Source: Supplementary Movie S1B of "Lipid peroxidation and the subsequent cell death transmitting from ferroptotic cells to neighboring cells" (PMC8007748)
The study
The authors induce ferroptosis, an iron-dependent cell death with lipid peroxidation, in mouse embryonic fibroblasts (MEFs) and NIH3T3 cells, using drugs such as erastin. They ask whether the treated cells affect other cells that never met the drug.

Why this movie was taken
It is one of two no-erastin controls (A and B) for a coculture experiment; in the other movies of the set the wild-type MEFs were first exposed to erastin. Here wild-type MEFs did not receive erastin. The medium was changed to annexin V binding buffer with 10% serum, and MEFs from Kusabira Orange (KuO) mice were added. Single panel: oblique-contrast transmitted light merged with red (KuO, marks the added cells) and green (FITC-annexin V, used as a cell death marker). Wild-type MEFs carry no KuO. 20x lens, one frame every 10 min for 15 h, starting 1 h after KuO MEFs and annexin V were added. No clock is printed. The scale bar is probably 50 µm, as in the matching figure.

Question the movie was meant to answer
Do the KuO MEFs and the wild-type MEFs change in shape, behaviour or annexin V signal over the recording, and if so, which cells and when?

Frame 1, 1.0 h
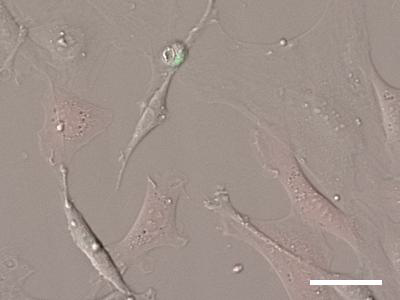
Two populations of mouse embryonic fibroblasts share this dish, and neither has met erastin. Fibroblasts grip the substrate through integrin adhesions and crawl by pushing out actin-rich lamellipodia. Cystine import feeds glutathione synthesis, which lets GPX4 detoxify lipid peroxides. Erastin blocks that import, so this control asks how KuO cells fare beside neighbours whose defence was not drugged. Annexin V binds phosphatidylserine, which healthy cells keep on the inner leaflet of the plasma membrane. Signal therefore means the lipid has been exposed or the membrane has ruptured; it does not by itself separate apoptosis from ferroptosis.

An hour after plating, the KuO MEFs have already attached and spread, with broad thin margins, pointed corners and granules gathered around the nucleus. The unlabelled cells, presumably wild type, range from thick spindles to very flat, barely outlined cells. Both populations lack clear annexin V signal, so their membranes appear intact. The exception is one rounded, blebbed body touching the tip of a spindle cell: annexin V marks part of it, and it is probably a dying or dead cell. It shows no obvious KuO, but a ruptured cell could have lost that protein, so its origin is uncertain. It was there at the start, so it represents background death, perhaps from culture or handling.

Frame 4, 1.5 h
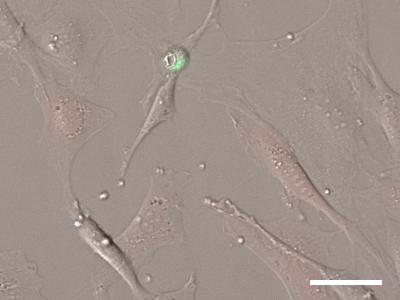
The fibroblasts of both populations are migrating, as expected of cells with working adhesions and intact metabolism. The elongated KuO cell has polarised: its ruffling front has drawn into a pointed process, while its granule-rich body has advanced roughly 25 to 30 µm that way in half an hour and left a thinning tail behind. Actin polymerisation probably drives the front, with myosin II contraction pulling the body along. The thick unlabelled spindle cell shows the other half of the cycle: its long rear process shortens, fastest in the last ten minutes, as its body moves away and thickens. Rear adhesions have probably let go, since the cell keeps a smooth outline and does not round up or bleb as in death. The KuO cell beside it instead loses its ruffled corners and lies flatter, so it is probably still spreading.

Neither population gains clear annexin V signal along its cell margins. The rounded body's peak annexin V signal nearly doubles, so more of its phosphatidylserine is becoming accessible, and no neighbour has followed it.

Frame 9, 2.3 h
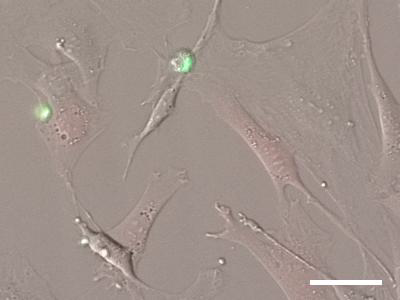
The fibroblasts keep remodelling their shapes without dying. The KuO cell beside the thick spindle, read earlier as still spreading, has now polarised: its broad sheet narrows into a column with a ruffled far end, probably because its flanks contract while actin assembly concentrates there. The elongated KuO cell replaces its pointed front with a broad, thin lamella reaching toward the spindle cell, while its rear splits into two tails, probably held by separate adhesions. Its body follows by about 20 µm, nearly all of it by 2.2 h, then pauses. At the left, an unlabelled cell crawls in from above from about 2.0 h and by 2.3 h meets and partly overlies the left KuO cell, so contact has not stopped it. The thick unlabelled cell shortens further and its surface roughens; that could be ruffling or early rounding, but it gains no clear annexin V signal along its membrane.

Annexin V brightens on the rounded body, consistent with more accessible phosphatidylserine as it degrades. A blurred annexin V-positive particle lies at the incoming unlabelled cell at 2.0 and 2.2 h and beside the left KuO cell at 2.3 h. A second touched the elongated KuO cell for one frame at 2.2 h and left, so these are probably drifting dead-cell fragments, not signals from the KuO cells themselves.

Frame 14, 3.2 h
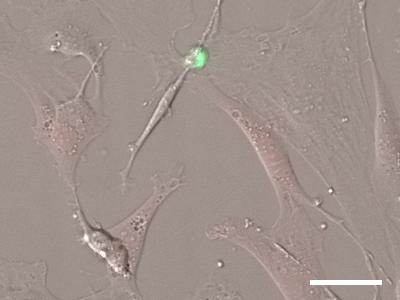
The fibroblasts keep exchanging protrusion for retraction while their membranes apparently stay intact. The unlabelled cell that crawled onto the left KuO cell now lies across it: its upper margin, which carries little KuO, is drawn into a narrow, taut process reaching back to the unlabelled cell above. The link thins gradually, probably because contraction pulls against a rear adhesion that still holds. The lower-right KuO cell's forked front rounds up, then flattens into one ruffled lamella as actin-driven spreading fills the cleft. The elongated KuO cell barely translocates.

The spindle cell beside the rounded body slims and stretches, ending in a small ruffled tip. The rounded body shifts about 10 µm, mostly in the last 20 minutes, probably tugged by attached neighbours. It remains the only steady annexin V source.

The annexin V-positive particle beside the left KuO cell was gone within ten minutes, supporting drifting debris. The thick unlabelled cell loses its remaining lower tail and becomes more compact and rough, still without clear annexin V signal; contraction or early rounding both fit, so death is not shown.

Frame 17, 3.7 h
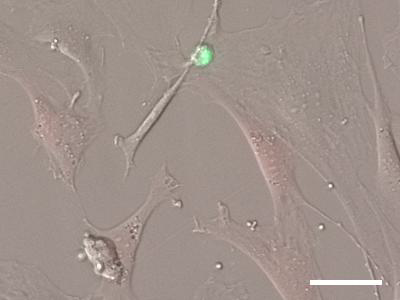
The thick unlabelled cell has lost its last long hold on its surroundings, and rounding now fits better than ordinary migration. Its upper process stays stretched toward the left KuO cell at first, shortens into a blunt club, then is pulled in completely over the last ten minutes, leaving a compact body with knobs that look like blebs. Cortical myosin contraction with adhesion loss probably drives this. The lumpy surface suggests early death rather than the smooth rounding of mitosis, but annexin V still shows no clear signal, so phosphatidylserine exposure or rupture is not yet evident.

The unlabelled cell lying over the left KuO cell loses its upper link: the taut process frees its far end and recoils into a curled stub, supporting the idea that it was under tension. Its granular lower end, which carries little KuO, tapers to a thread, while the KuO cell's labelled body stays spread behind it. The spindle cell forks its leading tip, and the lower-right KuO lamella splits again, so both still remodel actin. The rounded body remains the only clear annexin V source.

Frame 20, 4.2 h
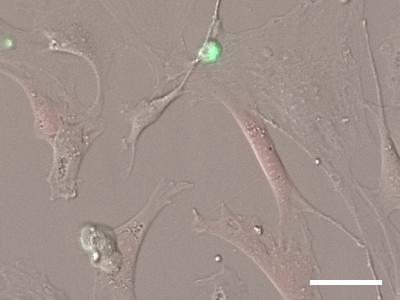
The thick unlabelled cell is probably passing from rounding into death. Its rough surface gives way to smoother, swollen lobes, as if water enters where the cortex has let go of the membrane, and in the last ten minutes a faint annexin V haze appears around its upper lobe. That would mean early phosphatidylserine exposure or leak, but the signal is weak and could be an out-of-focus fragment, so it needs to persist. Without erastin, this would be background death.

Nearby fibroblasts stay active. The spindle cell sprouts side processes, then broadens into a flatter body while still tethered to the rounded body. The elongated KuO cell narrows and its tail shortens, probably by contraction and adhesion release. At the left, the unlabelled cell, freed of its rear link, advances downward off the KuO cell: its granular body carries little KuO, while the labelled centre stays behind, so the two cells are separating.

Annexin V-positive particles appear in a different place each frame, consistent with floating debris.

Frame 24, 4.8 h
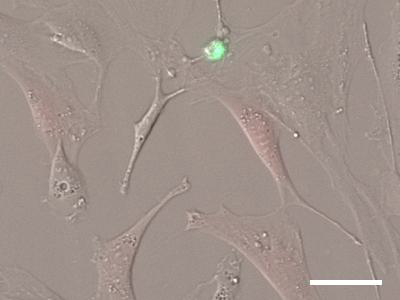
The thick unlabelled cell has let go of the dish, most likely as a dying cell. Its annexin V haze persisted and spread around the swollen lobes at 4.3 h, supporting phosphatidylserine exposure or leak, and by 4.5 h it was gone. Blurred rounded bodies, one clearly annexin V-positive, then floated through elsewhere for a single frame; either could be this cell, but the link is unproven. The KuO cell it lay against stays spread, without annexin V signal, so this death harmed no visible neighbour.

The spindle cell breaks free of the annexin V-positive body by 4.5 h, leaving a thin strand on it. It then sends out a new upper branch and a long, thin lower process, probably repolarising once that adhesion failed.

At the left, the unlabelled cell pulls nearly clear of the KuO cell, confirming that two cells overlapped there. It keeps a round, vacuole-like structure, perhaps a macropinosome, while the KuO cell spreads flatter.

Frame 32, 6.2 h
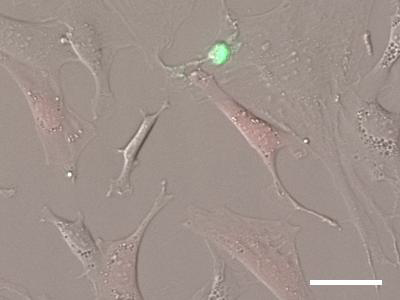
The elongated KuO cell turns its broad lamella into a directed front and meets dead-cell material without dying. Its flanks draw in until 5.7 h, probably by myosin contraction, and by 6.0 h a ruffling tip reaches the strand tethered to the annexin V-positive body. By 6.2 h the tip has partly drawn back, leaving a faint annexin V-positive patch outside it. That patch appeared beside the strand by 5.3 h, before the ruffles arrived, so it is probably membrane remnant from the dead body. The KuO cell keeps its label and gains no clear annexin V signal of its own.

The spindle cell touches the same patch near 5.3 h, then withdraws and shortens. The left unlabelled cell spreads a lamella that meets the lower KuO cell by 5.5 h while its rear is still tethered to its KuO neighbour. The tether is pulled into a thread by 6.0 h and is lost by 6.2 h, so the new front gripped before the rear let go. Its largest vacuole is gone by 5.2 h, but smaller dark ones remain.

A heavily vacuolated or droplet-rich unlabelled cell spreads in at the right edge, still annexin V-negative, so vacuoles alone do not signal death here.

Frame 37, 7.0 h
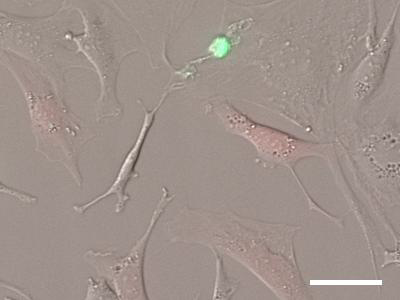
The elongated KuO cell abandons its front near the dead-cell material and repolarises. Its tip thins and withdraws from 6.3 h, leaving fine retraction fibres, while a new lamella spreads from the opposite end and reaches the thin processes on its right by 7.0 h. Myosin contraction probably pulls in the old front as actin assembly builds the new one. Contact-triggered withdrawal is possible, but ordinary front switching fits too. Vacuoles appear near its rear by 6.5 h, then cluster in the old front by 6.8 h. They may be macropinosomes; none carries annexin V signal, so uptake of debris is not shown, and the cell keeps its KuO.

The spindle cell extends at both ends, and its thin upper process comes close to the annexin V-positive remnant again by 7.0 h, still without signal itself. The left unlabelled cell stretches a tail, then slides mostly out of view, and the lower KuO cell spreads a ruffled margin into the vacated space. The vacuolated cells on the right keep moving or flattening, so they are alive.

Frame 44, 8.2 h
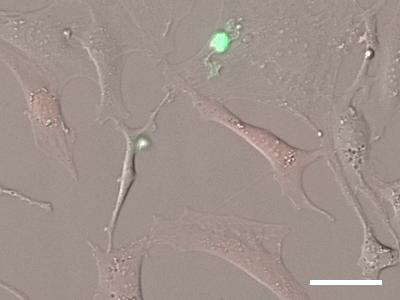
The elongated KuO cell keeps switching fronts and survives another contact with dead-cell material. By 7.2 h its lower flank ruffles over fresh vacuoles, which favours macropinosomes made by ruffles folding back. A blurred annexin V-positive body overlies it at 7.3 h only and is gone by 7.5 h, leaving no lasting signal on the cell. The cell then stretches its upper end out again and meets the spindle cell's tip, so the front I called abandoned had only paused.

The spindle cell gathers its forked lower end into one thin process touching the lower KuO cell, then branches above. That KuO cell withdraws its long upward process and broadens. The annexin V-positive remnant comes free from the spindle cell's side and swings on its strand beneath the dead body, probably released from an adhesion. A new annexin V-positive particle lies beside the spindle cell at 8.2 h, probably debris unless it persists.

A vacuolated cell on the right migrates nearly 50 µm, trailing a tail, so its motility machinery works.

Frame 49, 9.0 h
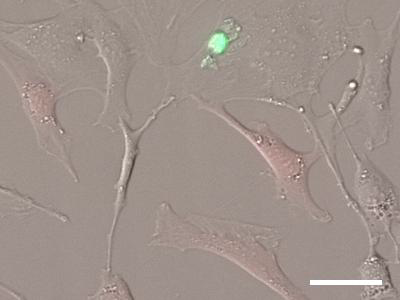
The vacuolated cell on the right shows a complete migration cycle: its body advances about 45 µm toward the cell below, drawing its rear into a thin tail whose knobbed tip lags behind. Rear adhesions probably hold while myosin pulls the body forward. The beaded process that seemed to be its tail at 8.2 h is separate by 8.5 h, and is either another cell's process or a shed fragment.

The elongated KuO cell forms dark vacuoles by 8.5 h, a ring-like fold in its lower lamella at 8.7 h that is gone by 8.8 h, and new flank ruffles, all consistent with macropinocytosis. The two lower KuO cells part, leaving a fine link that is lost by 9.0 h. The spindle cell's lower process lengthens as its KuO partner withdraws, so their contact holds.

The annexin V-positive particle beside the spindle cell is gone by 8.3 h, confirming drifting debris. The membrane remnant draws up against the dead body, perhaps as its strand recoils. No living cell gains clear annexin V signal.

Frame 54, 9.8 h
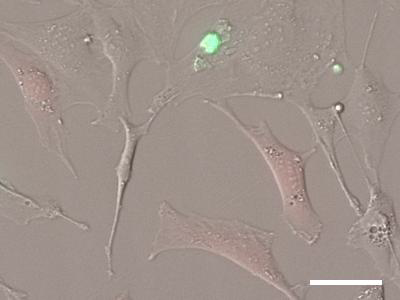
The elongated KuO cell commits to its lower front. By 9.5 h its pointed lower end has broadened into a ruffling lamella, and its body follows while the upper tail thins and draws back from the spindle cell's tip. Actin assembly at the front and myosin-driven rear retraction would explain this. A burst of ruffles on its upper flank at 9.2 h collapses to a spike within ten minutes, and dark vacuoles reappear, again consistent with macropinocytosis.

The lower KuO cell draws away, leaving the spindle process with a free tip by 9.8 h, while the spindle cell's upper branch spreads a small lamella.

On the right, a refractile bead gains annexin V from 9.3 h and, unlike drifting debris, keeps it through 9.8 h. It and an unmarked bead shift together, probably dragged by a migrating cell. The signal suggests phosphatidylserine exposure on a shed fragment; the cells around it stay spread and unmarked. The vacuolated cell's vacuoles become larger, perhaps by fusion, still without annexin V signal.

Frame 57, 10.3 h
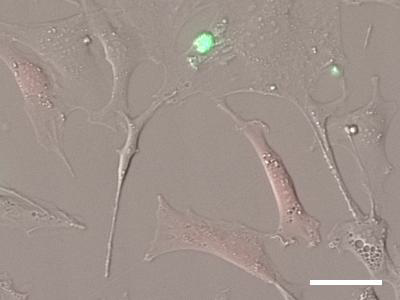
The elongated KuO cell drives its lower front into the other KuO cell, where the two margins touch by 10.2 h. By 10.3 h the front is forked into two ruffling lobes, perhaps because contact slows actin assembly at its middle. Its flank spike thins to a thread against the neighbouring process and is lost by 10.3 h, probably as an adhesion fails. The body slims and the upper tail shortens, yet a new ruffle fans out at the tail's base, so the rear can still protrude.

The upper-right cell loses its long upper process between 10.0 and 10.2 h. The process snaps, leaving a segment behind, while the cell stays flat and unmarked: mechanical tearing during migration, not death. The unmarked bead then moves away while the annexin V-positive bead stays nearly in place, so the two are not coupled as I suggested.

The vacuolated cell's vacuoles look larger still as it spreads leftward, without annexin V signal. The dead body remains the brightest source.

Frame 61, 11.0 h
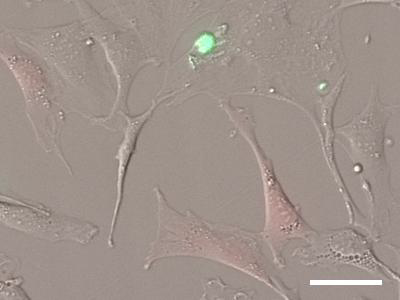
The elongated KuO cell and the vacuolated cell advance into contact, and both stay alive. The KuO cell's ruffling lobes flatten by 10.7 h as its lower body broadens into a wedge between the other KuO cell and the vacuolated cell. Contact probably damps ruffling, while the upper tail thins under tension.

The vacuolated cell spreads a thin lamella toward it, and its vacuoles, which I had read as enlarging, are now smaller and line its lower edge in a crescent. They may have shrunk, or split as the cell flattened. Its knobbed tail shortens: the unmarked bead travels down with it, then separates from the tail tip by 10.7 h, so the tail probably dragged that bead.

The spindle cell's free lower process recoils about 25 µm between 10.5 and 10.7 h, then extends slightly, suggesting abrupt adhesion release followed by renewed protrusion. The annexin V-positive bead shifts slowly and keeps its signal; neither population gains any of its own.

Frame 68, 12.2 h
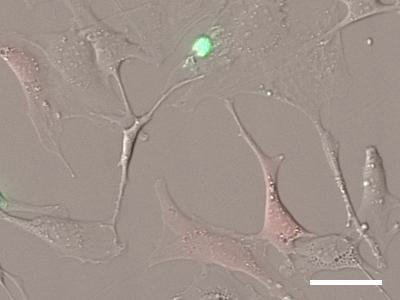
The migrating fibroblasts now mostly rearrange around contacts. The elongated KuO cell stays wedged between the other KuO cell and the vacuolated cell, so its advance has stalled. Its lower tip draws in, its upper tail thins to a taut strand by 12.0 h, and a flank protrusion appears by 11.7 h and lasts. The vacuolated cell withdraws its ruffled lamella between 11.3 and 11.7 h, consistent with contact inhibition of locomotion.

The left unlabelled cell advances into the spindle cell's free lower process by 11.3 h; their contact holds. The spindle's upper-left branch broadens into a granular lamella, or that is an overlapping cell. At the right, the flat cell narrows, then its blunt rear retracts roughly 25 µm after 11.7 h. An unmarked bead sits against it until 12.0 h; at 12.2 h a small annexin V-positive spot lies there instead, so the bead has probably exposed phosphatidylserine.

The persistent annexin V-positive bead shifts by 11.7 h and is lost by 11.8 h, supporting a loosely held fragment. A bright annexin V-positive body touches the left unlabelled cell at 11.2 h and is gone ten minutes later, without marking it. A separate source then stays at the left edge from 11.7 h and extends along adjoining processes by 12.2 h; it may be debris or an off-field cell. The KuO cells remain unmarked.

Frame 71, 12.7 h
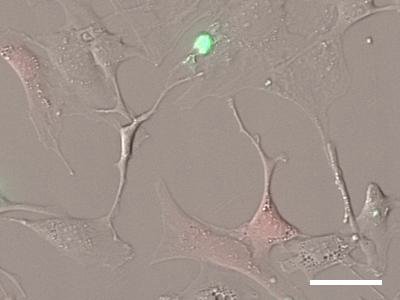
The elongated KuO cell is now compacting against its neighbours rather than crawling through them. Its lower tip withdraws by 12.5 h, and its body shortens into a triangular base spread along both contacts. Its upper tail is thin and kinked by 12.7 h, so tension along it has probably eased. It keeps its KuO without gaining annexin V signal. The vacuolated cell pushes its lamella back out by 12.3 h, carrying vacuoles into it, so its earlier withdrawal was temporary.

The unlabelled cell at the right edge retracts its blunt rear another 25 µm or so, fastest in the first ten minutes, probably as adhesions yield to myosin pull. The small annexin V-positive spot that took the bead's place at 12.2 h travels with it and brightens. It does not outline the membrane, so attached or engulfed debris fits better than death.

The left-edge annexin V source fades to a blurred haze while the processes beside it persist, favouring debris or an off-field cell.

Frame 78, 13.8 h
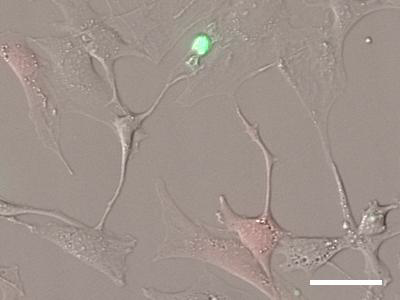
The elongated KuO cell breaks its stall by building a new front over its KuO neighbour. A small flank bud at 12.8 h becomes a ruffled lobe by 13.3 h, then a thick process, probably driven by local actin assembly. Its lower tip also pushes out again by 13.3 h between its neighbours. The upper tail straightens, so tension has probably returned after the easing I inferred. The cell keeps its KuO and stays annexin V-negative.

The right-edge unlabelled cell contracts into a compact, granular body between 13.0 and 13.3 h, then keeps spiky processes. Its annexin V spot remains local, if more diffuse, so death is not shown, but this cell now needs watching.

The spindle cell's lower process shortens and straightens while the left unlabelled cell spreads beneath its tip. A small annexin V-positive particle persists near the lower KuO cells from 13.3 h; it may be the unmarked bead seen there earlier, now exposing phosphatidylserine.

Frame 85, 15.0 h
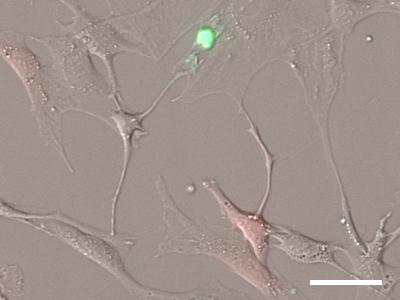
The right-edge unlabelled cell now looks alive: its compact, granular body opens from 14.3 h into a flatter shape with long arms. Its annexin V signal dims from 14.8 h to less than half its 13.2 h peak but is still present at 15.0 h, as a faint patch on one upward arm. Respreading requires working adhesions and actin, so the earlier contraction was probably reversible. Attached or engulfed debris still fits the signal best, but local phosphatidylserine exposure on the arm cannot be excluded, because the crowded cells there make its outline uncertain.

The elongated KuO cell lengthens its new front by about 15 µm into a tapered, vacuole-bearing process, and its body narrows behind it, probably as cytoplasm moves forward. It keeps KuO and gains no clear annexin V signal. The vacuolated cell slims into a spindle, and the left unlabelled cell draws its fan into a narrow body, leaving the spindle cell's lower tip nearly free.

The spindle cell's upper process straightens against the faintly annexin V-positive remnant, probably under tension, without becoming positive. So far, no KuO cell in view has visibly died, even beside dead-cell material.

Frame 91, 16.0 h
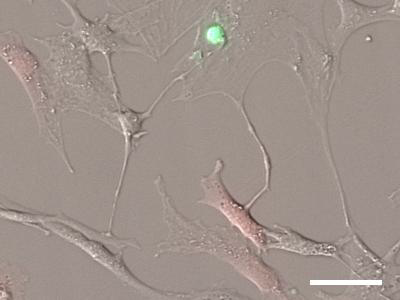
The elongated KuO cell now commits to its newest front: by 15.8 h the tapered process broadens into a lamella with a knobbed leading tip. Its lower tip pulls out from between its neighbours by 16.0 h and the body shifts about 10 µm, mostly in the last ten minutes, most likely through actin assembly in front and myosin-driven rear release. Its kinked upper tail still holds.

The flat unlabelled cell beside the spindle cell grows spikier, and its granular cytoplasm spreads toward the spindle's body, probably as it contracts and redistributes its contents. The right-edge cell's arm keeps faint annexin V on its shortening, rounded tip until 15.3 h. By 15.5 h the arm and the signal are gone and a refractile, unmarked body lies near its base. Flat cytoplasm still covers the site, so recovery is likely, but crowding hides the cell's fate. A rounded, faintly annexin V-positive body touches the left KuO cell's tip at 15.7 h and is gone by 15.8 h, leaving that cell unmarked: another floating dead cell.

Across the recording, both populations keep migrating. Annexin V stays confined to the original dead body, its remnant, debris, the unresolved left-edge and right-edge signals and probably the unlabelled cell that detached near 4.5 h; no KuO cell visibly dies. Undrugged neighbours and scattered background death therefore did not visibly kill KuO cells here.

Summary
Mouse embryonic fibroblasts survive and crawl by coupling actin-driven protrusion to adhesion, myosin contraction and rear release, while their intact membranes keep phosphatidylserine away from annexin V. From 1.0 to 16.0 h, KuO and unlabelled cells, neither given erastin, behaved this way. The elongated KuO cell extended a lamella by 2.3 h, switched fronts from 6.3 h, advanced downward by 9.8 h, stalled between neighbours near 12 h, then built a new front from 12.8 h and moved along it by 16.0 h. Unlabelled cells also migrated: one crawled over the left KuO cell from about 2.3 h and left it by 6.2 h, and the spindle cell broke free of a dead body by 4.5 h and repolarised.

That body was partly annexin V-positive at 1.0 h. Its signal rose more than tenfold to a plateau near 8.5 h, then declined by about a quarter, consistent with progressive lipid exposure or rupture that then ended. One thick unlabelled cell rounded by 3.7 h, swelled, gained a faint annexin V haze at 4.2–4.3 h and left by 4.5 h, probably dying. Other annexin V signals mostly behaved as debris.

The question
Both populations changed shape and position throughout, but no KuO cell visibly died or gained lasting annexin V signal of its own (1.0, 8.2, 12.2 and 16.0 h). Among unlabelled cells, only the thick one probably died (3.7–4.5 h; swollen at 4.2 h). The bright dead body was present from the start. The left-edge source at 11.7–12.7 h could not be assigned to a cell, and a weak signal on the right-edge cell from 12.2 to 15.3 h was not clearly its own.

The movie answers the question clearly for the cells in view, but only partly for the populations: few cells are tracked and some leave. The companion control agrees, with its KuO cells staying spread. In one erastin-exposed companion movie a KuO cell does round up into a blebbed body, so such a change would have been visible here. The size of any erastin effect still needs counts across many fields.

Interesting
1. The dead body and its annexin V-positive remnant persist to 16.0 h while living processes touch the remnant. Fibroblasts can engulf apoptotic cells, but less efficiently than professional phagocytes [PMC5712531]; poor clearance or a tether may explain this. Persistence is well supported; the cause is a guess. Feeding cells pH-sensitive-dye-labelled corpses, with phosphatidylserine blocked or unblocked, would test uptake.

2. Vacuoles repeatedly follow ruffling in the elongated KuO cell (6.5–9.8 h) and crowd another cell that still migrates. They suggest macropinocytosis, although constitutive macropinocytosis is reported to be low in these fibroblasts [PMC4689489], so confidence is moderate for the KuO cell and low for the other, where lipid droplets are possible. Fluorescent dextran, a droplet dye and the inhibitor EIPA would separate these.

3. The right-edge cell gains an annexin V spot at 12.2 h where an unmarked bead had just been, compacts at 13.0–13.3 h, then respreads from 14.3 h. The signal dims but stays on one arm until 15.3 h and is gone by 15.5 h. Attached debris is likelier than reversible phosphatidylserine exposure, but confidence is low among crowded cells. A membrane label, a viability dye and confocal imaging would show which membrane binds annexin V.

